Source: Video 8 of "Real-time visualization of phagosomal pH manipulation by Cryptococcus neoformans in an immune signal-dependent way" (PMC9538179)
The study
The authors coat fungal cells with a pH-sensitive dye, add them to human macrophages (THP-1 monocytic cells differentiated with PMA) and follow uptake of the fungi and the pH of the compartment (phagosome) that holds them. They compare fungal species and host cells in different activation states.

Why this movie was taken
It is one of the live recordings of macrophages with serum-opsonized C. neoformans, added at about 5 yeast per macrophage just before imaging. Grey is transmitted light. Red marks the yeast (cytoplasmic mCherry in the strain described; the caption does not name the strain). Green is pHrodo Green on the yeast surface: non-fluorescent at neutral pH, brighter as the surroundings become acidic. Single panel, 40x objective. The printed number is time in minutes, 0 to 195, one frame every 3 min. The macrophage activation state is not stated, and no scale bar is visible in the frames supplied.

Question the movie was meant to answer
Over about three hours, how do the yeast and macrophages interact, and how do the green signal and the position of individual yeast relative to the host cells change, if at all?

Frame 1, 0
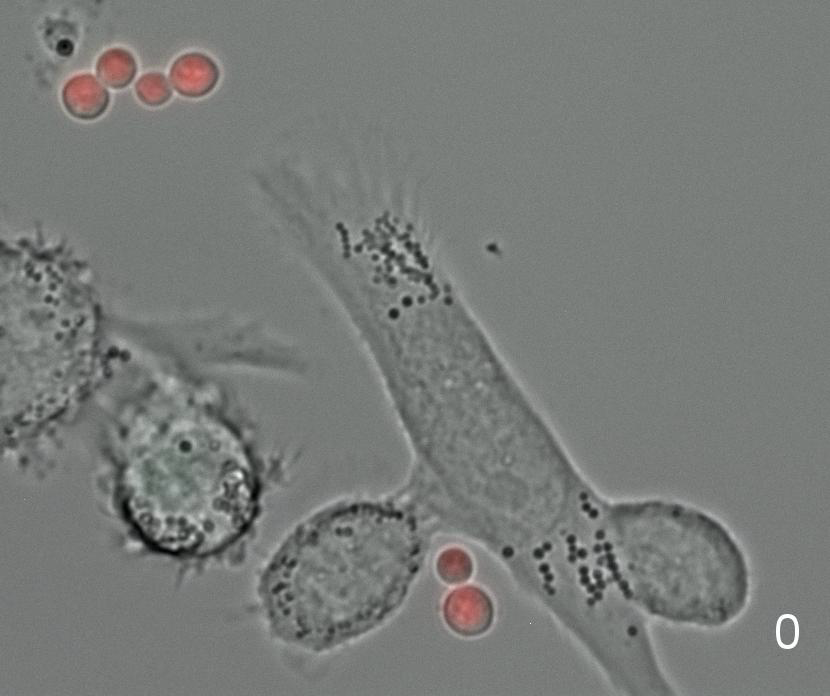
Human THP-1 macrophages are meeting serum-opsonized Cryptococcus, and uptake has not visibly begun. Serum opsonins, mainly complement fragments, should let macrophage receptors grip the yeast, after which actin drives the membrane around it. In other work, the sealed phagosome then fuses with endosomes and lysosomes while V-ATPase pumps protons in. Cryptococcus can survive there, partly by resisting or limiting that acidification, and can sometimes be expelled alive. Here, mCherry locates each yeast and pHrodo on its wall or capsule reports whether its surroundings turn acidic.

All six yeast show mCherry without detectable pHrodo, as expected in near-neutral medium. Four lie in a chain, away from the large macrophages; two sit in the gap between an oval macrophage and a long, polarized one, close enough to be caught but with outlines still outside both cells. The unequal pair could be mother and bud, or simply stuck together.

The macrophages vary: the long cell spreads a fringed lamella at one end and carries clusters of dark granules, probably lipid droplets or lysosome-related vesicles, while rounder neighbours bear spiky surface projections. One rounded cell has a faint diffuse green haze but no visible yeast, so this is probably autofluorescence or shed dye, not an acidified yeast phagosome.

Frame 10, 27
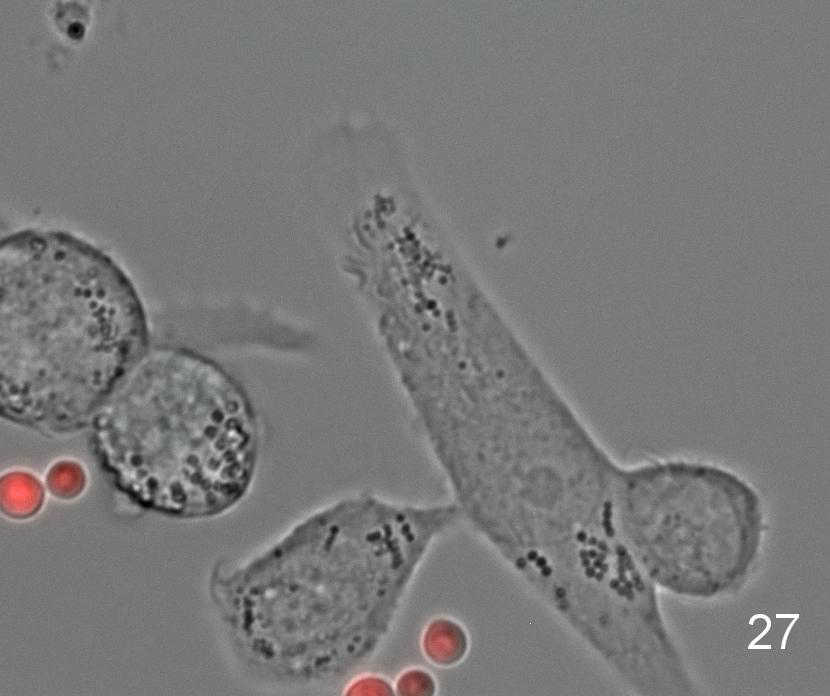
Uptake still has not begun: yeast pass close to the macrophages, but none is visibly held or enclosed. Cryptococcus has no motility of its own, so currents or slight agitation probably carry it. The chain of four is gone by 3 min, and the pair in the gap shifts repeatedly, leaving and returning as pairs or trios whose identities cannot be traced. Being close at time 0 therefore did not mean capture; opsonins help only if receptor contacts outlast the drift. At 27 min, yeast lie beside the rounded cells and below the oval one, all with mCherry but no detectable pHrodo.

The macrophages are remodelling their cortex meanwhile. The two rounded cells lose their spiky projections and become smooth between about 12 and 24 min, while the smaller one moves up against its neighbour. The oval cell spreads and tapers into a process touching the long cell, whose fringed lamella becomes a smoother lobe by 27 min. Actin turnover probably drives this, with no evident link to yeast. The faint haze fades without any yeast, again favouring background.

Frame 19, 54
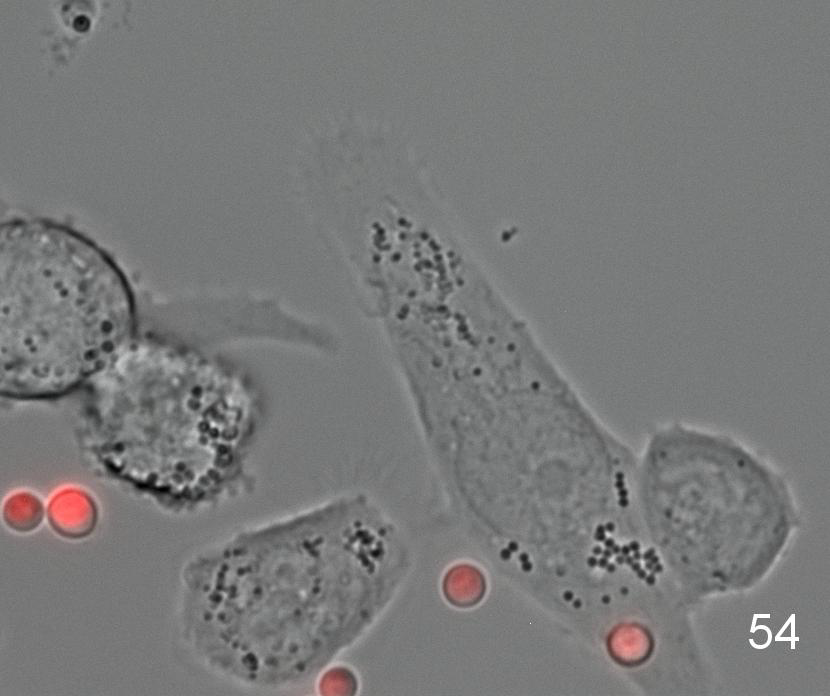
The long macrophage has probably made the first lasting capture. One yeast already overlaps its lower flank at 33 min, slides about a diameter along it by 36 min, and then stays within roughly a yeast diameter of that place through 54 min. Other yeast still tumble and exchange positions, including the pair beside the rounded cells, so opsonin receptors are probably holding this one. Its thick dark rim and bright centre differ from those of loose yeast and suggest that it sits higher, on the cell's upper surface, although transmitted light cannot exclude an open cup or sealed phagosome. It keeps its mCherry and shows no pHrodo, which fits a yeast that is bound but not yet enclosed.

The macrophages keep remodelling. The oval cell loses its contact with the long cell between about 42 and 48 min and ends blunt, with fine fibres at its edge. The smaller rounded cell grows a rough, ruffled surface again, and the cell on the long cell's other side flattens and turns angular, consistent with spreading. Neither visibly holds yeast, so this need not be phagocytosis.

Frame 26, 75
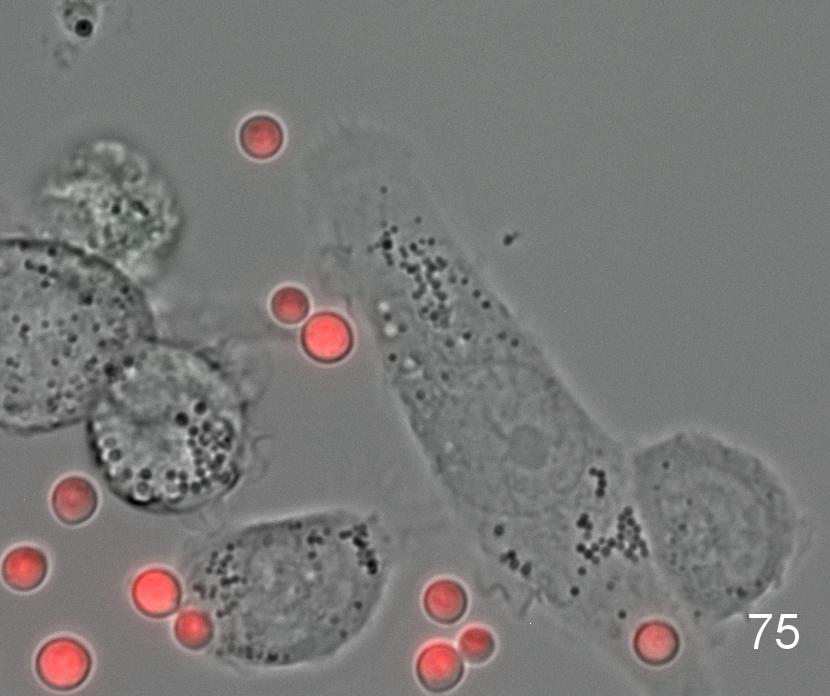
The oval macrophage has probably made a second lasting contact. An unequal yeast pair reaches its edge by 60 min and is still there at 75 min, with the smaller yeast against the margin. Another pair and a single yeast meanwhile slip several diameters past the long macrophage's flank in the same direction, as drifting particles would. The pair's persistence suggests opsonin receptors are holding it, though no cup closes around it. The five yeast in view become twelve, too fast for budding, so most have drifted in.

The long macrophage keeps its yeast within about a yeast diameter, strengthening the case for capture. It still lacks detectable pHrodo some 40 min after first overlap, and no membrane is seen around it, so it is probably still bound at the surface. By 75 min this cell shows membrane folds and several clear vesicles, possibly macropinosomes.

The smaller rounded macrophage smooths, then throws out thin veils without touching yeast. A loosely attached round cell arrives by 60 min and rests by the larger one; its faint diffuse haze, without yeast, is probably autofluorescence.

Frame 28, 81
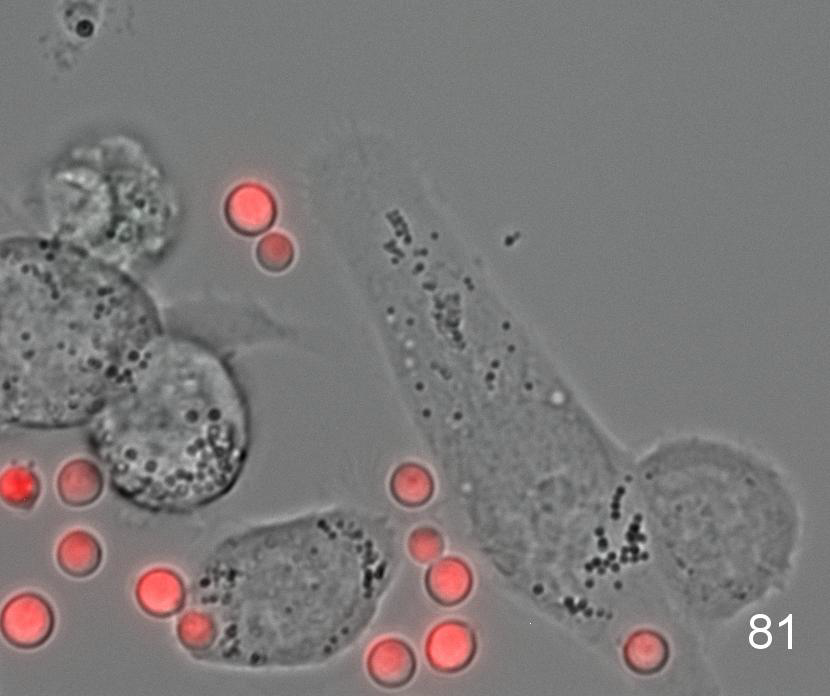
The oval macrophage has probably begun to engulf part of the pair it caught. The smaller yeast, which lay against its margin at 75 min, now overlaps the cell's edge, with the cell outline running around its outer side, while the larger partner remains outside. Actin-driven membrane advance from opsonin receptors would explain this, though transmitted light cannot separate an open cup from membrane passing over or under the yeast. Both keep mCherry without detectable pHrodo, as expected before sealing and acidification.

The pair near the long macrophage's flank turns over and drifts toward that cell's fringed end, so it was never firmly held. The long cell's earlier yeast stays close to its place, still without pHrodo.

The smaller rounded macrophage withdraws most of its veils by 78 min and becomes smooth. Beside it, the thin pointed sheet that has reached toward the long cell since the start, probably a lamella of the larger rounded cell, stays in place. One yeast comes to rest against the smaller cell's lower side, too recently to call captured.

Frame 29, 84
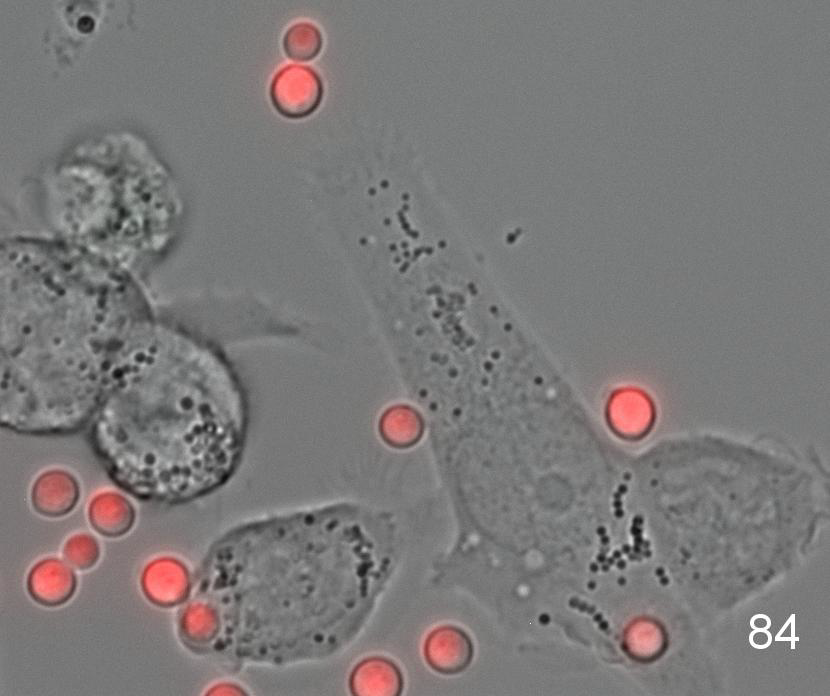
The long macrophage is spreading, and its membrane now reaches the yeast it has held longest. Within 3 min its lower flank has pushed a thin, ragged lamella toward the oval cell, with clear vesicles and folds near its base, and folds also appear at the lower side of the held yeast. Actin-driven ruffling would explain both, and the vesicles may be macropinosomes. Contact may have triggered it, but spontaneous ruffling is equally possible; no yeast is held in the space between the two cells. The neighbour on its other side becomes angular and throws up fine folds at its outer edge, with no yeast there.

The oval cell's outline still curves around the smaller yeast of its pair, and the larger partner remains outside. A single yeast now lies against the long cell's upper flank, too recently to call captured. Loose yeast move around these contacts: the unequal pair drifts beyond the fringed end, and a new yeast appears in the notch between the long cell and its neighbour. No yeast shows detectable pHrodo, so none of the holds has produced evident acidification.

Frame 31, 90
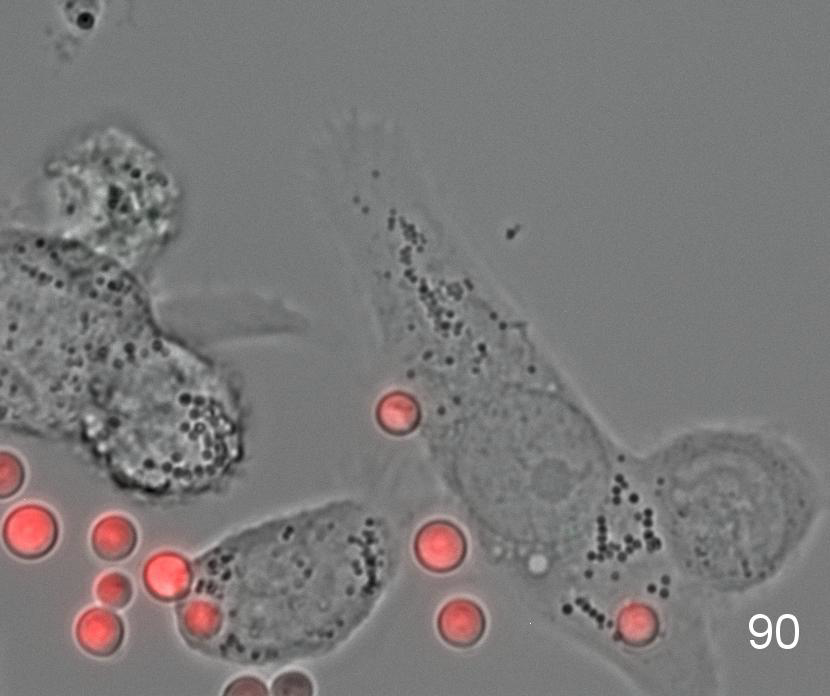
The long macrophage is wrapping membrane around the yeast it has held since about 33 min. At 87 min a pale ring about one and a half yeast diameters wide encircles it, and by 90 min a closer arc follows its edge while its thick dark rim weakens. This fits an actin-driven cup or ruffle closing over a surface-bound yeast that is sinking into the cell, though sealing cannot be seen. The delay since contact therefore lay mostly in binding and engulfment.

The oval macrophage is drawing the smaller yeast of its pair further in: its margin bulges smoothly around the outer side, while the larger partner is still outside, pressed against the edge. No yeast shows detectable pHrodo, so no sealed, acidified compartment is evident.

Other contacts fail. The yeast against the smaller rounded macrophage is free by 87 min, and those in the notch and beyond the fringed end are gone. The one at the long cell's upper flank stays and now overlaps its margin.

The long cell withdraws its ragged lamella by 87 min, and its clear vesicles become one larger one plus tiny ones, possibly by macropinosome fusion. Two arriving yeast have weak mCherry, perhaps from low expression or lost viability.

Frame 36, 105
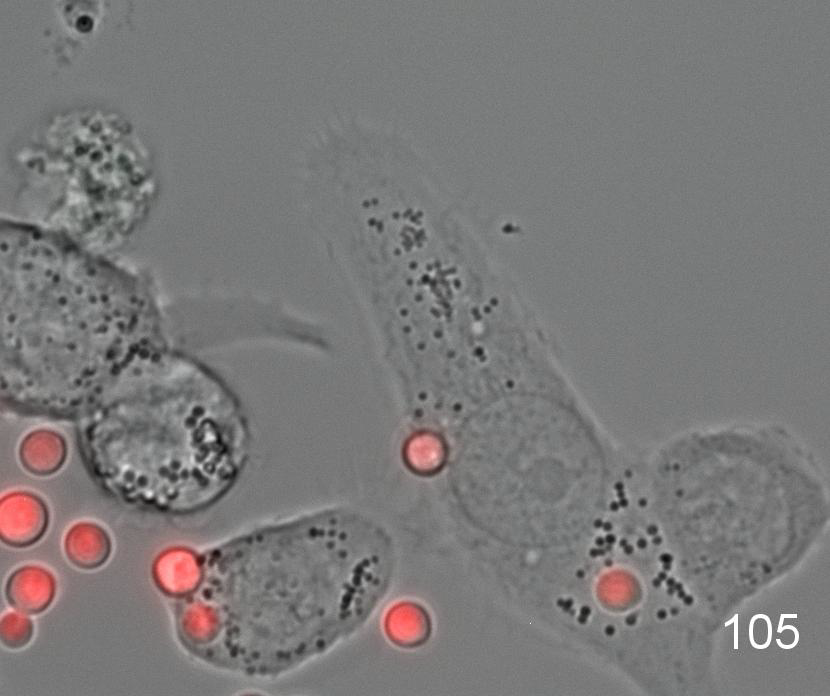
The long macrophage finishes enclosing its first yeast and carries it inward. A tight pale outline replaces the dark rim by 96 min and the yeast lies in the focal plane of the cell, as expected once it has left the upper surface. Between 99 and 105 min it then moves about a yeast diameter toward the nucleus, and dark granules come to surround it, probably because the phagosome is pulled along microtubules. At 105 min its pHrodo just rises above that of loose yeast, so acidification may be starting roughly 10-20 min after enclosure, though over an hour after contact. One frame this weak cannot settle it.

The same cell is securing the yeast on its upper flank, which shifts toward the nucleus and overlaps the cell margin while others drift past; its rim is still thick and dark, so it is probably still on the surface. Near the fringed end, the cell throws up folds at 96–99 min. A clear vesicle appears there by 102 min and has moved inward by 105 min, a sequence that fits macropinocytosis.

The oval macrophage has stalled: its smaller yeast remains within the bulge and the larger partner stays at the edge, both without pHrodo. The smaller rounded macrophage becomes smoother again without holding yeast.

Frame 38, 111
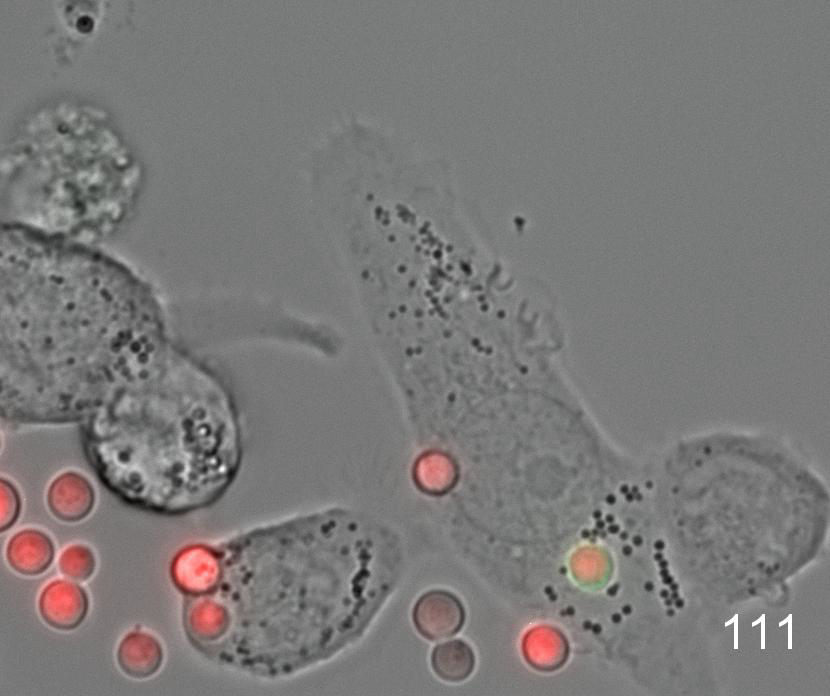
The long macrophage is acidifying the compartment around its first yeast, the first clear pHrodo signal on any yeast. Barely above background at 105 min, the rim is unmistakable by 108 min and about half as strong again at 111 min, following the yeast surface where the dye was placed. Since acid can build up only in a closed space, this makes a sealed phagosome much more likely than surface attachment, probably with V-ATPase now pumping protons in. The rise comes some 10-20 min after membrane closed around the yeast, so most of the hour since first overlap went into binding and engulfment rather than into resisting acid. The yeast keeps its mCherry and moves just over another diameter toward the nucleus among dark granules, probably on microtubules, though contact with the granules does not show fusion.

The long cell's upper-flank yeast and the oval macrophage's pair remain held without pHrodo, so acidification is local to one compartment. Another yeast reaches the long cell's lower edge, too recently to call captured, while this cell also ruffles on a yeast-free side.

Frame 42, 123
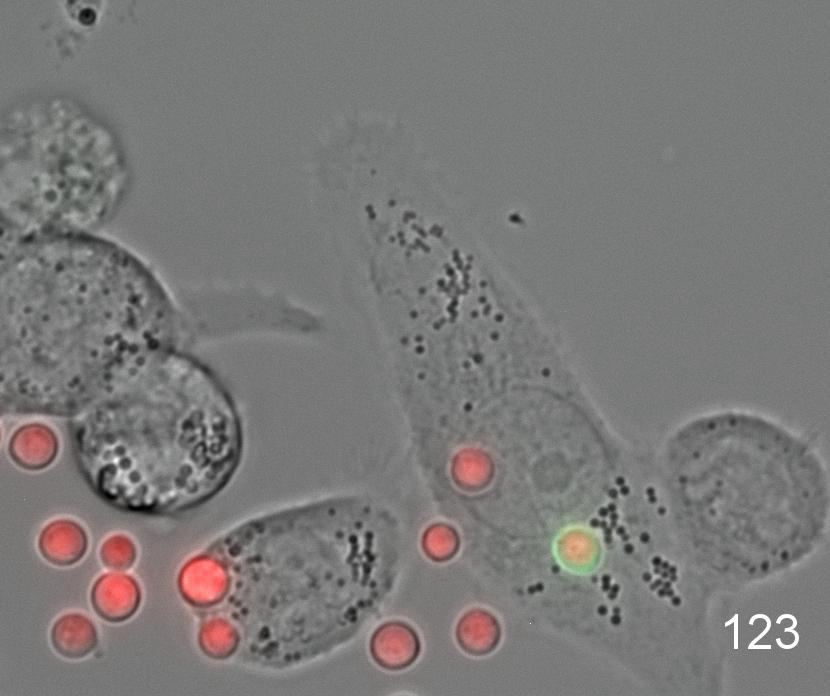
The long macrophage has brought its first phagosome to a steady acid state. The pHrodo rim rises by nearly half between 111 and 117 min, becoming almost complete, then holds level through 123 min. A plateau fits proton pumping balanced by leak or buffering in a sealed compartment, though pHrodo here gives no absolute pH. The yeast keeps its mCherry, so acidification has not visibly destroyed it, and it now lies against the nucleus.

The same cell is pulling in its upper-flank yeast. Membrane folds appear just beside it at 114 min and a crescent of membrane lies around its outer side at 117–120 min; by 123 min its thick dark rim has softened and it has moved about a yeast diameter inward, reaching the nuclear edge. This repeats the first yeast's enclosure and inward transport, so internalisation is likely, but without pHrodo neither sealing nor acidification is shown.

The oval macrophage seems to be losing its grip on the smaller yeast. The enclosing bulge persists to 120 min but is largely gone by 123 min, leaving the yeast protruding, so the cup probably never sealed. The yeast at the long cell's lower edge also leaves by 114 min, so that contact failed.

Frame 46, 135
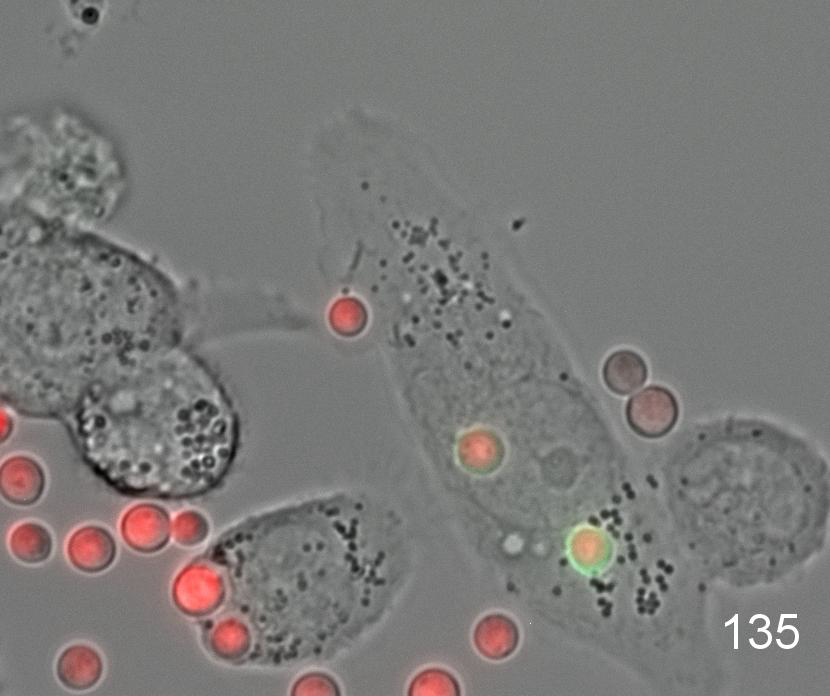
The long macrophage is now acidifying a second phagosome. Its upper-flank yeast, beside the nucleus since 123 min, gains a faint pHrodo rim at 132 min that nearly doubles by 135 min, so a sealed compartment is now much more likely. Both yeast moved inward before pHrodo became clear, which suggests that internalisation and transport precede or accompany acidification, probably as endosomes and lysosomes deliver V-ATPase. Acidification followed visible enclosure by about 10-20 min both times, whereas contact to enclosure took nearly an hour for the first yeast and under 40 min for this one. Capture time therefore varies more than acidification time within this cell. The first yeast stays bright with pHrodo, and both keep their mCherry.

The same cell gains clear vesicles near the nucleus from 126 min and throws up folds toward its fringed end, consistent with macropinocytosis. A loose yeast comes to rest at that flank by 132 min.

The oval macrophage regains its smaller yeast: still protruding at 129 min, it lies within the cell margin again by 135 min. Neither partner shows pHrodo, so this cup has probably not sealed.

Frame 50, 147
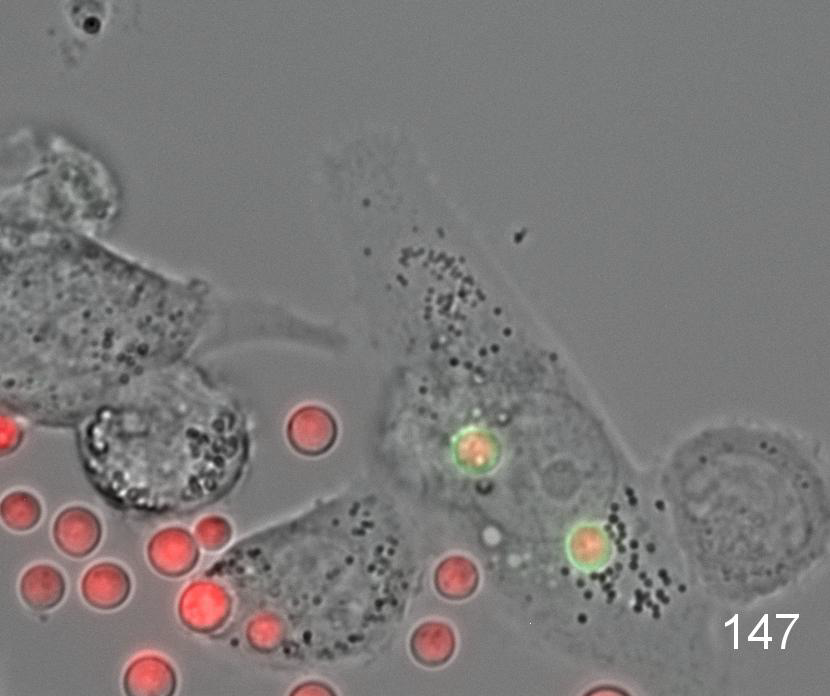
The long macrophage keeps acidifying its second phagosome: the pHrodo rim, faint at 135 min, becomes brighter and more complete by 147 min, approaching the first. Continuing V-ATPase pumping in sealed, retained phagosomes would explain this. Both yeast remain beside the nucleus with mCherry, so neither shows expulsion or visible destruction. From 144 min the cell body thickens and folds around the second phagosome, and small vesicles lie beside it at 147 min; these could be endosomes or macropinosomes, but no fusion is visible.

The oval macrophage moves its smaller yeast further in, slowly at first and then more sharply after 144 min. The gap to the larger partner widens, so the two were probably not a firmly joined mother and bud. Engulfment now looks likely, but pHrodo remains undetectable. Another unequal pair settles against this cell's tip from 141 min, perhaps tethered.

The yeast resting at the long cell's flank is gone by 138 min, another failed contact.

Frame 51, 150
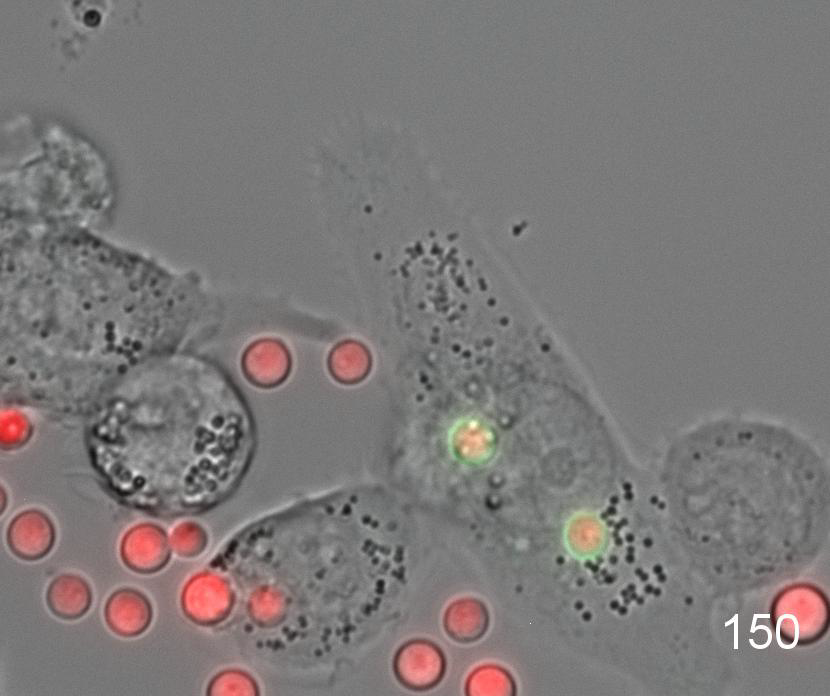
The oval macrophage moves its smaller yeast about half a yeast diameter further from its lower margin, while the larger partner stays pressed against the outside of its tip. The yeast now sits well within the cell outline, strengthening the case for engulfment, though the gap between the two has not widened further. It still shows no pHrodo, so it may lie in an unsealed cup or a phagosome that has not acidified detectably.

The unequal pair at this cell's tip slips away by about half a diameter, weakening my suggestion that it was tethered.

The long macrophage retains both yeast beside its nucleus, with mCherry and bright pHrodo rims, so both compartments remain acidic without visible expulsion. Its clear vesicles near the nucleus fade, perhaps by shrinking or leaving focus.

The smaller rounded macrophage again becomes smooth and rounder, with only faint folds beyond its lower edge. Loose yeast continue to drift between cells.

